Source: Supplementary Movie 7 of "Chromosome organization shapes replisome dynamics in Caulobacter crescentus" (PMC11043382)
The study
The authors film the DNA replication machinery (replisomes) in live Caulobacter crescentus, a bacterium with one circular chromosome that is replicated once per cell cycle. Two replisomes start at the origin, and each copies one chromosome arm. The authors ask how the two are arranged in the cell, and use mutants to test what chromosome organization and transcription do to them.

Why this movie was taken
It shows a strain (CB15N ∆rsaA) in which rsaA, a very highly transcribed gene on the right chromosome arm, is deleted. DnaN, the replisome β-clamp subunit, is fused to sfGFP. Grey is phase contrast, showing cell shape; the overlaid colour scale (dark purple to orange to yellow-white, apparently the paper's 'inferno' scale) shows DnaN-sfGFP intensity, brighter meaning more DnaN. Cells grow on an M2G agarose pad at 28 °C. Single field, one frame every 2 min; printed clock 00:00 to 03:18 h:min. Scale bar 10 µm.

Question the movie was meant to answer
How is the DnaN signal distributed in cells without rsaA, and how does it change over time as they grow?

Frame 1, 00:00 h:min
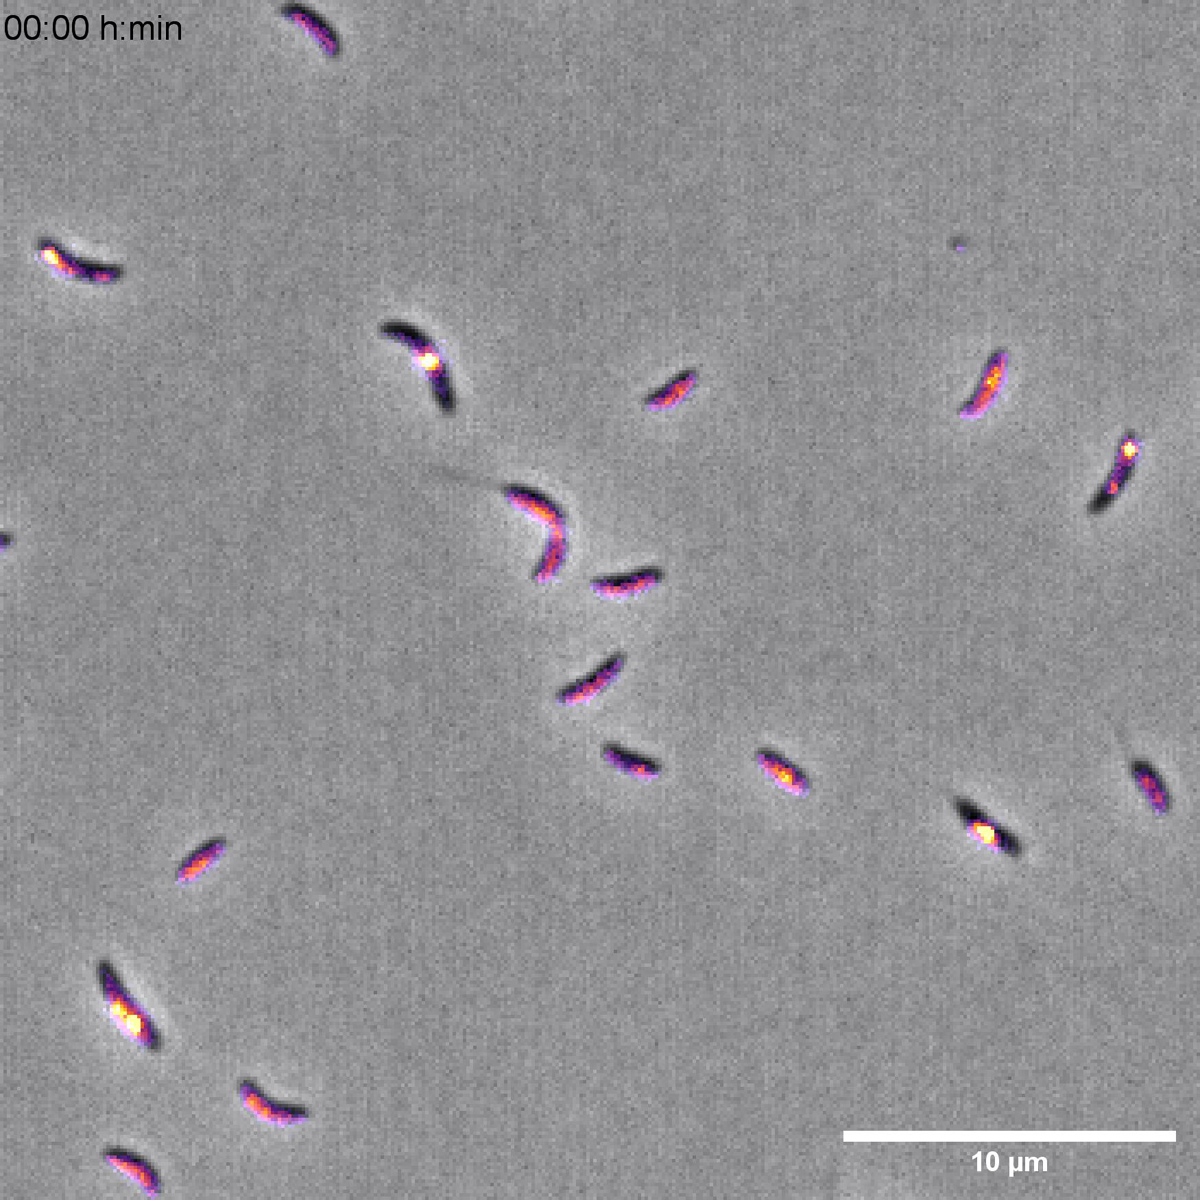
Each Caulobacter cell carries one circular chromosome, copied once per cycle by two replisomes that leave the origin in opposite directions. DnaN, the ring-shaped clamp, tethers polymerase to DNA. Because lagging-strand synthesis needs repeated clamp loading, active replisomes concentrate DnaN-sfGFP into foci, while unloaded clamps diffuse through the cytoplasm. In wild-type cells, swarmers hold off initiation through CtrA; replication then starts at the origin near the old, stalked pole, and the replisomes generally move toward midcell as the arms are copied. RsaA forms the surface layer, and its gene carries dense RNA polymerase traffic that could impede the right-arm replisome. Deleting it tests whether that traffic helps set replisome spacing.

The population is asynchronous. Many short cells show diffuse DnaN, as expected for G1 swarmers, and a long, bent cell with a thin, probably stalk-like extension is also diffuse, so it has probably finished copying and is nearing division. Others are replicating: one has a single focus near midcell, one has two adjacent foci, and one has a bright focus near a pole with a weaker one farther in. A single focus could be two replisomes too close to resolve. The diffuse signal's bias to the same side across cells suggests channel misalignment, not membrane binding.

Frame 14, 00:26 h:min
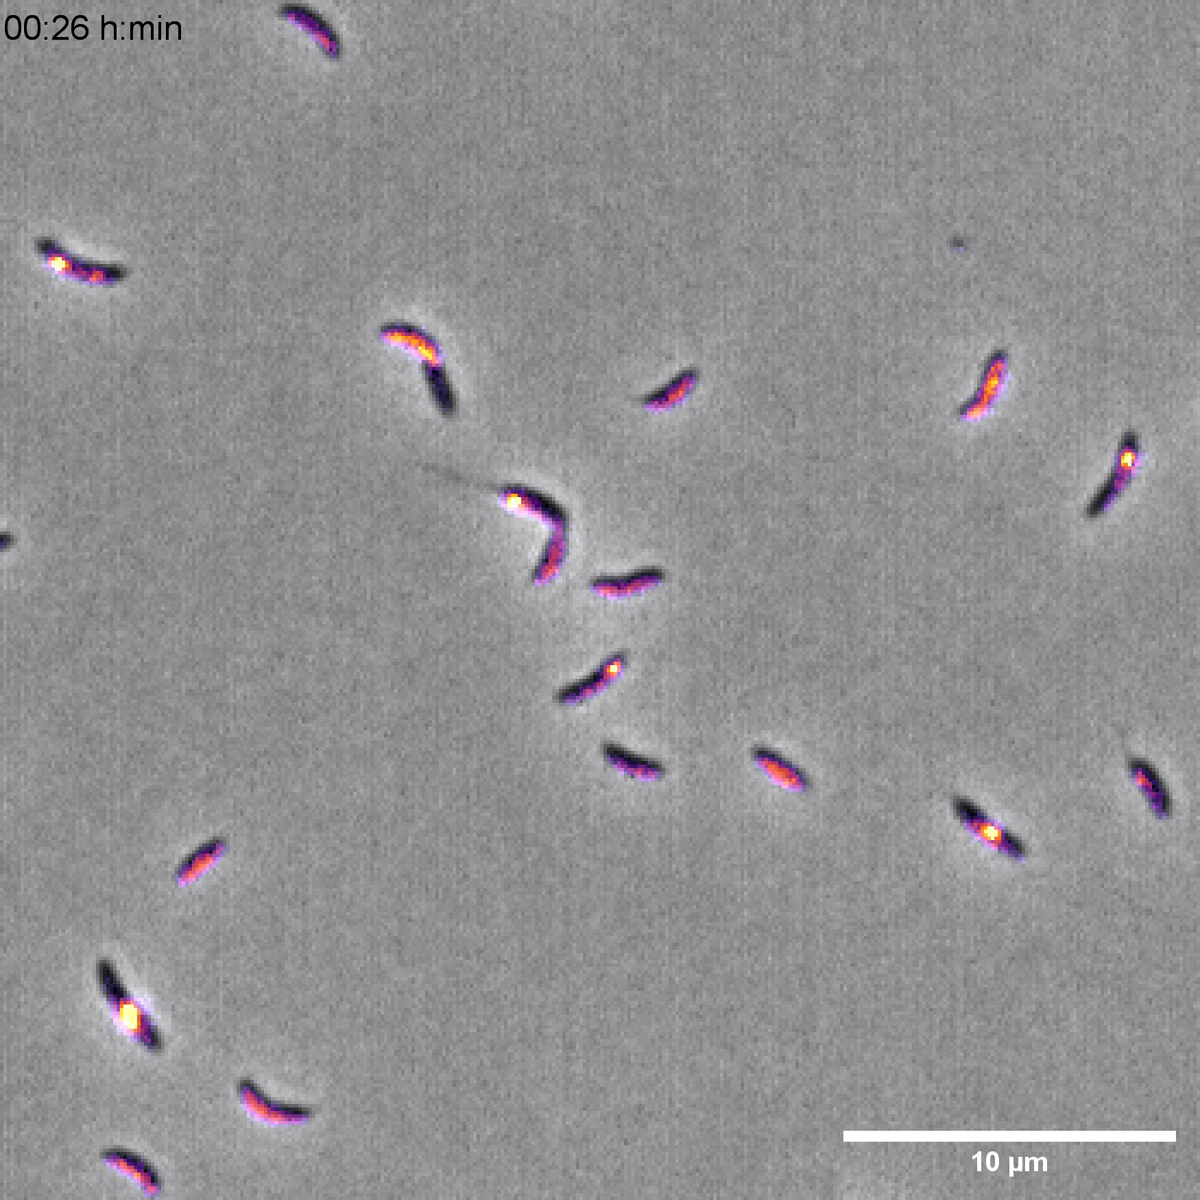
Replication switches on in three cells and off in a fourth. In the long stalked cell, DnaN gathers into a focus at the stalked pole between 00:08 and 00:12, draining the diffuse signal from that half only. Because free clamps would mix along an open cell within seconds, the two cytoplasms are probably already sealed off. In wild type, the stalked compartment clears CtrA and reinitiates while the swarmer compartment waits, which fits here. A nearby diffuse cell forms a polar focus by 00:12, and its cytoplasm darkens as clamps load. A short stalked cell does the same at its stalked pole at 00:10, then its fainter focus wavers inward. All three foci shift somewhat inward.

The curved cell loses its midcell focus by 00:04, probably as replication terminates, yet its DnaN fills only one half, about sixfold brighter in total than the other, and stays there through 00:26. Compartments had probably closed around release, leaving one daughter with little DnaN.

In the cell with two adjacent foci, these converge into one unresolved focus, so spacing between replisomes is not fixed.

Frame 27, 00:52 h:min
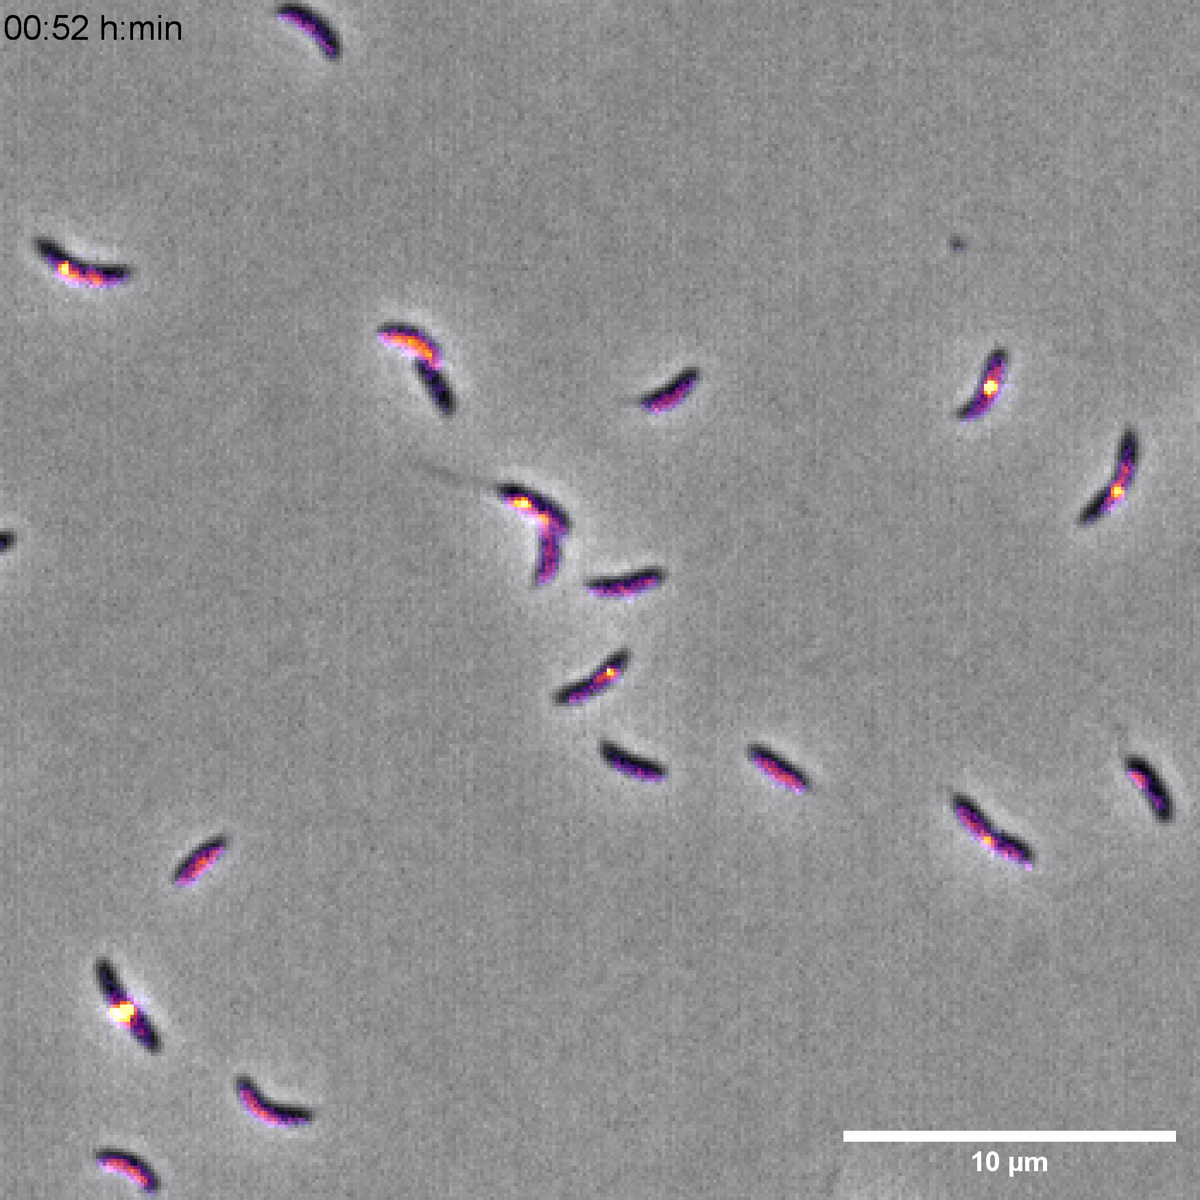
Cells are now caught starting, progressing through and finishing replication. In one previously diffuse cell, clamps load into a focus between 00:50 and 00:52 while its cytoplasm dims. This probably marks initiation, yet the focus appears near midcell rather than at a pole, so its origin may lie unusually far in.

In the neighbouring cell, the replisomes move about 1 µm from near one pole to around midcell. Their signal stretches along the cell after 00:36, leaving a main focus with a weaker trailing signal, so the two have probably separated. The long stalked cell also gains a second, weaker focus farther from its stalk. In contrast, the two foci in another cell draw closer together.

A constricting cell keeps a bright midcell focus until 00:50, then releases its clamps into both halves in nearly equal amounts by 00:52, probably at termination. Its compartments were therefore probably still open, unlike those of the curved cell, whose DnaN-poor daughter stays dark and now shifts relative to its sister.

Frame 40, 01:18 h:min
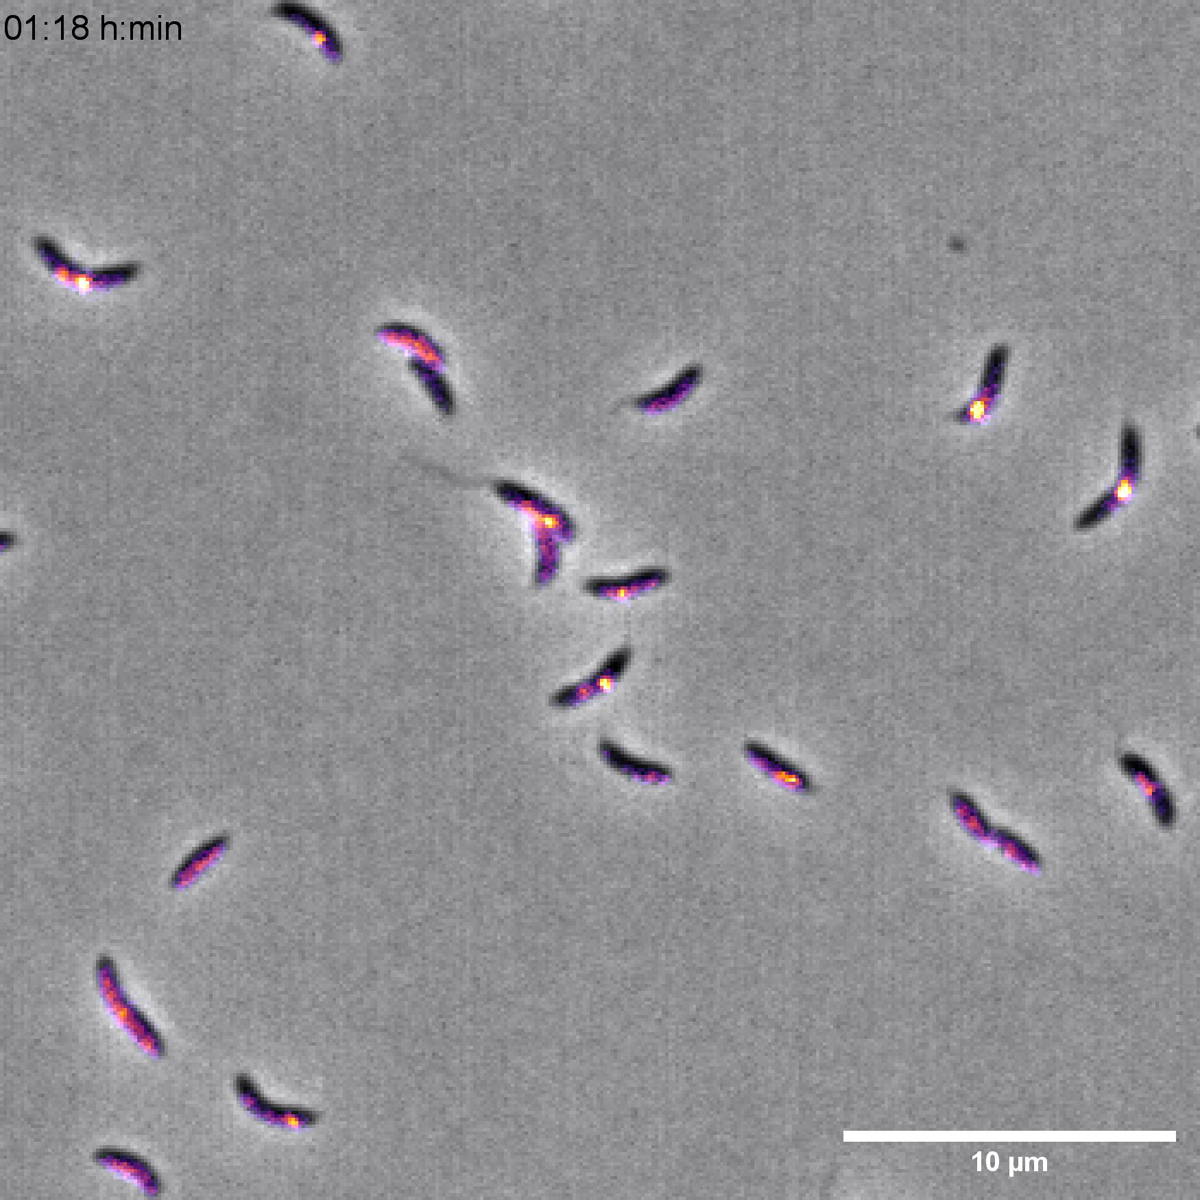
A run of former swarmers is now entering S phase. Between 00:54 and 01:14, five diffuse cells gather DnaN into a focus, placed anywhere from a pole to near midcell. In the one just below the stalked cell, almost all the clamp collects at one pole at 01:04. Within about 14 min the signal breaks into several spots and shifts toward midcell, so the new replisomes probably leave the origin region and do not stay tightly paired.

Older replisomes advance too: in the stalked compartment the brightest focus shifts away from the stalk. Conversely, the bent cell at the far side draws its stretched signal into one bright midcell focus, so separation is reversible.

One long cell loses its intense midcell focus between 01:00 and 01:02, and clamps fill both halves, indicating probable termination before compartments seal.

The focus that formed near midcell at 00:52 weakens as its cytoplasm partly refills, but it never disappears; it moves about 0.9 µm toward one pole and brightens there by 01:10. The cell that started at 00:54 also moves its flickering focus from near midcell toward one end. In wild type, replication starts with the origin held near the stalked pole (PMC6667618), so these origins may first lie away from the pole, though a failed first start followed by a polar one is not excluded.

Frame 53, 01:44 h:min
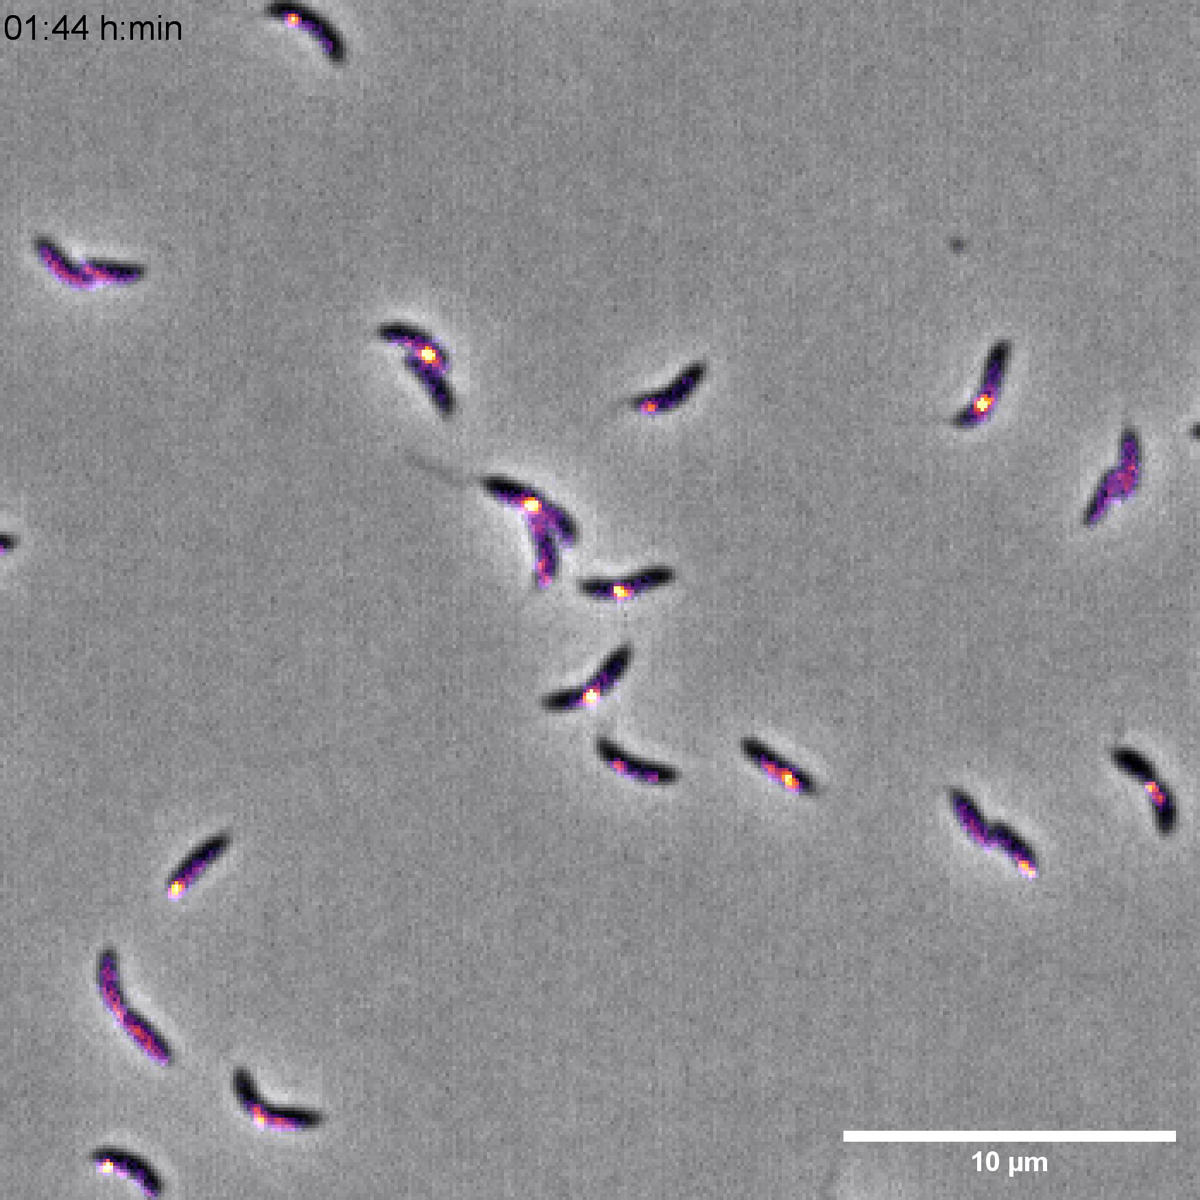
Two cells finish replication and then separate. Each keeps a bright midcell focus until 01:26 and loses it by 01:28, as clamps spread nearly equally into both halves, probably after the forks meet at the terminus. By 01:44 the halves pivot or slide past each other at the constriction, so division follows quickly.

Daughters restart unequally. In the pair that released its clamps first, one half gathers DnaN at its outer, old pole by 01:44 while its sister stays diffuse, which would fit earlier CtrA clearance in a stalked compartment, although nothing here shows CtrA. The stalked cell's likely swarmer daughter gains a weak focus at 01:28, which flickers and wanders along the compartment toward its outer pole. If that is its start, it lags its sibling by nearly 80 min, consistent with a longer G1. Three other diffuse cells form foci near a pole. The curved cell's DnaN-rich daughter instead forms one from 01:42 nearer its sister, an unexpected position if that end is its new pole.

Elsewhere, one focus resolves into two at 01:32–01:38, then merges by 01:40. Without rsaA, then, replisomes still separate and re-approach within minutes.

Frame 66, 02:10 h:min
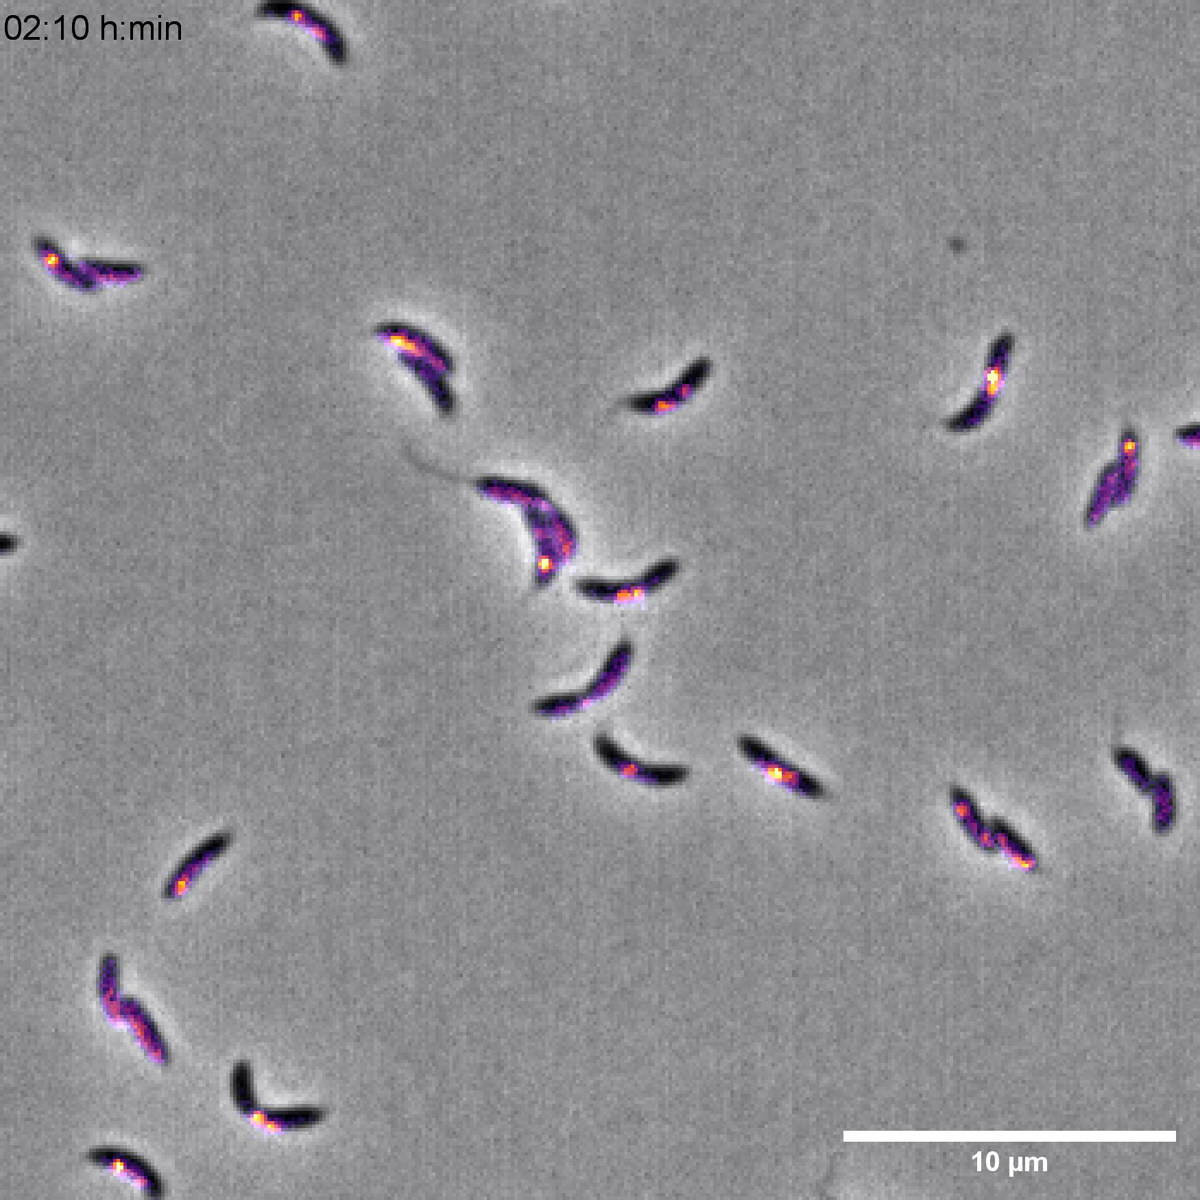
Three more cells finish replication, and daughters from earlier rounds start again. The stalked compartment that loaded clamps at 00:08–00:12 loses its focus between 01:52 and 01:54, giving about 100 min of copying if this is termination. Its DnaN spreads along the cell. The cell just below and a third cell, which then bends at its constriction, also release their clamps after about 100 min. The stalked cell's likely swarmer daughter holds a bright polar focus by 02:08.

In two sister pairs, one half gathers DnaN near its outer, old pole while the other stays diffuse, again fitting unequal CtrA clearance. The pair that restarted first behaves differently: its second sister forms a bright focus near its own outer pole at 01:48, only about 4 min after the first, and keeps it, with brief fading, through 02:10. Sisters therefore need not restart far apart.

Elsewhere, a focus near a stalked pole stretches into two while moving toward midcell, then merges there by 02:10. Other foci split or converge, so the replisomes still move partly independently without rsaA.

In the curved cell's DnaN-rich daughter, the inner focus fades and DnaN reappears nearer the outer end, much as in the cell that began near midcell at 00:52. Whether the inner focus marked initiation stays uncertain.

